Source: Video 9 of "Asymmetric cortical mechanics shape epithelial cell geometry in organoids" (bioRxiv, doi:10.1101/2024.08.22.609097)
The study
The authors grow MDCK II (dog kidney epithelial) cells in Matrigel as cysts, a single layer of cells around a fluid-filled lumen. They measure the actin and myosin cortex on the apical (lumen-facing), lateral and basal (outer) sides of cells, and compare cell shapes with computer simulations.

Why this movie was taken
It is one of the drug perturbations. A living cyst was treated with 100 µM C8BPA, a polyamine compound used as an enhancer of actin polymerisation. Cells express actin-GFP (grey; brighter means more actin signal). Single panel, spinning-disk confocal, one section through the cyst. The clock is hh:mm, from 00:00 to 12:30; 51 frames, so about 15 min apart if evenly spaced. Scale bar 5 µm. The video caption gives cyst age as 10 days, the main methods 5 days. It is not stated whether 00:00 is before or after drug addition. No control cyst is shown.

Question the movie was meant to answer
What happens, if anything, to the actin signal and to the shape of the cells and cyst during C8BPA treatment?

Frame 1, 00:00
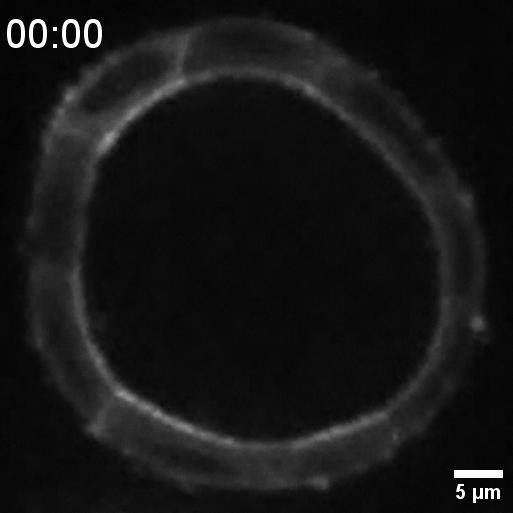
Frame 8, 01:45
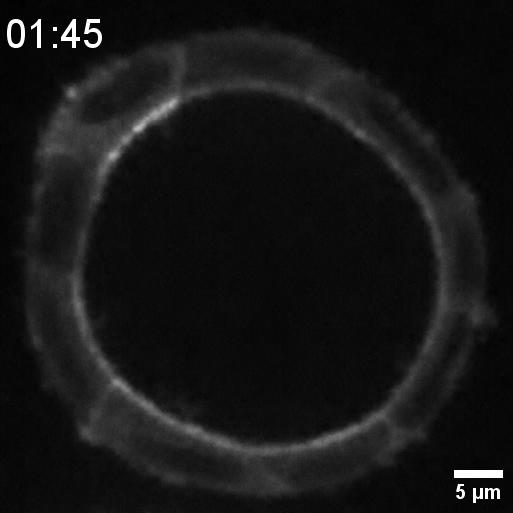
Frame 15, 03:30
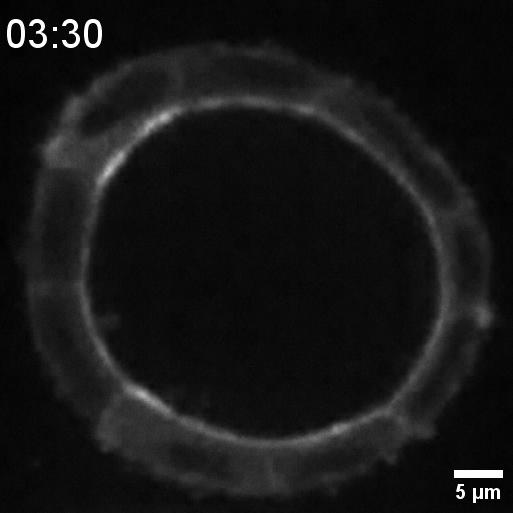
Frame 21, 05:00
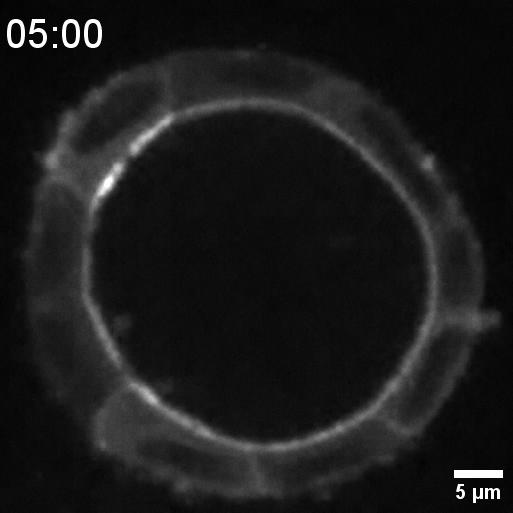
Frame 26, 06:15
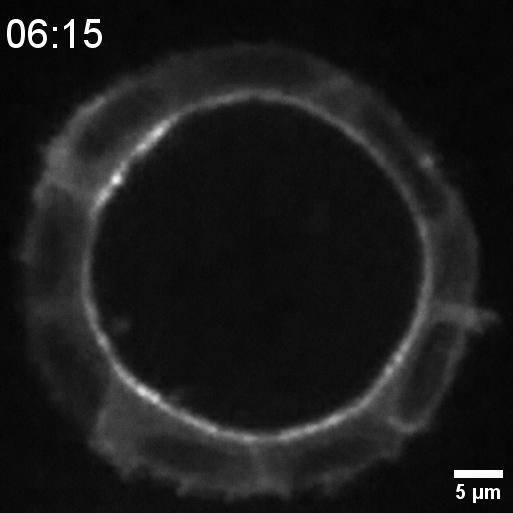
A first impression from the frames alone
The wall gains section area while the lumen shrinks, which a shifted plane through a spherical shell cannot produce. Seen: the lumen section falls by about 30% and the wall section grows by about a fifth (notes), while the outer width along the longer axis barely changes and the other outer axis shortens. Established geometry: in a concentric spherical shell, a section at any height that still crosses the lumen has the same wall area, because both squared radii fall by the same amount. Drift large enough to remove 30% of the lumen section should also visibly narrow the outer outline along both axes. Inference: cells probably swell, grow, or move into this plane as the lumen loses fluid. Some lost lumen water could enter cells, or cells could grow over 12.5 h; no division is visible in this section. The cyst is not a perfect sphere and oblique walls blur, so the size of the gain is uncertain.

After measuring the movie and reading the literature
Wall thickens as lumen shrinks; swelling unproven
In one kidney-cell cyst treated with an actin-promoting compound, the fluid cavity shrinks by nearly 30% in section and the cell wall gains about a fifth; roughly half of that gain is what a deflating hollow ball of unchanged cell volume would show, and a single section cannot tell whether the rest is cell swelling or uneven shape.

The observation holds in the one C8BPA cyst filmed. Over 12.5 h the lumen section falls from 1123 to 808 µm² (-28%) and the wall section grows by 18-23% under six of six outer-edge rules. Both outer axes shorten by 3-5%, which corrects the reader. Nine cells are in view at start and end, and nine of nine have area ratios of at least 1.02, though single-cell values are imprecise.

The inference cannot be settled. Cell volume, z shape and z position were not recorded, and no vehicle cyst is shown.

Two steps in the argument fail. First, the null is incomplete. A concentric shell cut at another height keeps its wall area, as the reader says and as rendered shells confirm, but a shell that deflates at constant cell volume must gain wall section: +11% for this lumen loss. About half of the gain is therefore ordinary deflation. Second, the shell is not concentric. The lumen moves about 1.9 µm within the outline, and a rendered shell with its lumen 2.5 µm off-centre in z gives a 29% lumen loss with a 16% wall gain after an 8 µm shift. I do not favour drift alone, since the same cells persist, but 'cannot produce' is too strong.

What remains is 7-12 percentage points, or +7.5 to +12.6% in sphere-equivalent wall volume. It could be swelling or growth, or stronger shrinkage along z.

The comparison movies count against a simple answer in either direction. In movie 8, with no C8BPA, lumen loss after frame 76 comes with a 32% wall gain where constant volume predicts 26%; counted from frame 1, the end value is 1.33 against 1.15 predicted, and sphere-equivalent volume rises 21%. In movie 7, three of three cysts whose lumens grow in latrunculin keep more wall than predicted (0.95, 1.00, 1.01 against 0.87, 0.94, 0.90), mostly from the first 15 min. So four of four comparison cysts show a positive excess of the same order, without C8BPA and with lumens moving both ways. That makes the residual in movie 9 nonspecific. It may be the error of judging volume from one section, or real volume gain under several treatments.

The paper already reports that C8BPA makes cells more cuboidal and radially elongated (Fig. 7c-d, Appendix Fig. 7h) and relates lumen occupancy to cell shape through an ideal spheroid (Appendix Fig. 6). It does not, in what I read, plot wall area or cell volume. The nearest opened paper, PMC8460836, measures MDCK lumen area and cell thickness under drugs. New here is only the wall-area bookkeeping and an unexplained excess of about 10%. A z-stack with cell volumes and a vehicle control would decide.

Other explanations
1. True cell swelling or growth of about 10%, in addition to deflation (about 30%). For: residual positive in 6 of 6 edge rules in movie 9 and in 4 of 4 comparison cysts; 9 of 9 cells have ratios of at least 1.02. Against: the same excess appears without C8BPA and with a growing lumen, as a section or shape error would also give; no 3D data. Not excluded.
2. Plane shift alone through an off-centre shell (about 5% as sole cause; a contribution is plausible). For: a static rendered shell with the lumen displaced 2.5 µm in z and shifted 8 µm gives lumen 1110 to 789, wall 814 to 946 (+16%), outer 1924 to 1735 (-10%), so 'cannot produce' fails outside the concentric case. Against: the reader's theorem is right for concentric shells (rendered wall 796, 795, 799 at 0, 5, 10 µm); z displacement is assumed, and 8 µm of drift is hard to square with the same nine cells in view.
3. Threshold, blur or brightness artefact (under 5%). Against: checks. For: the rejected half-height rule.
4. Extra cells entering or dividing (under 5%). Against: nine cells at start and end.

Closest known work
Nearest: PMC8460836 (opened, passages), lumen shape in MDCK spheroids; measures lumen area, cell thickness and lumen volume after pumping and cytoskeletal drugs; ddAVP enlarges the lumen with little change in cell thickness. Same: MDCK lumen section and wall thickness under perturbation. Differs: no C8BPA, no inference of cell volume from wall section in the passages read.
PMC12238380 (opened, passages): MDCK lumen index and lumen volume after laser cutting. Same: lumen loss measured. Differs: no cell-volume test from wall section in the passages read.
PMC12346661 (not opened; search listing): myosin-2B knock-out and MDCK cell size.
Left as new: only the wall-area bookkeeping and its roughly 10% excess over a constant-volume sphere, cause unknown.

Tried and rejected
My first draft said that movie 8 wall volume changes by about 7% or less and that movie 7 could not be measured; the first was wrong (up to +11% from frame 76, +26% from frame 1) and the second is replaced by a new segmentation with checked contours. The first draft also used the four losing sectors as evidence against swelling; the per-cell ratios (9 of 9 at least 1.02) do not support that. Half-height outer edge rejected. Two scripts gave nothing. Movie 8 frames 11, 20 and 31 gave inconsistent walls (632, 917, 350 µm²) and were not used. First movie 7 outlines leaked. Searches found no direct match.

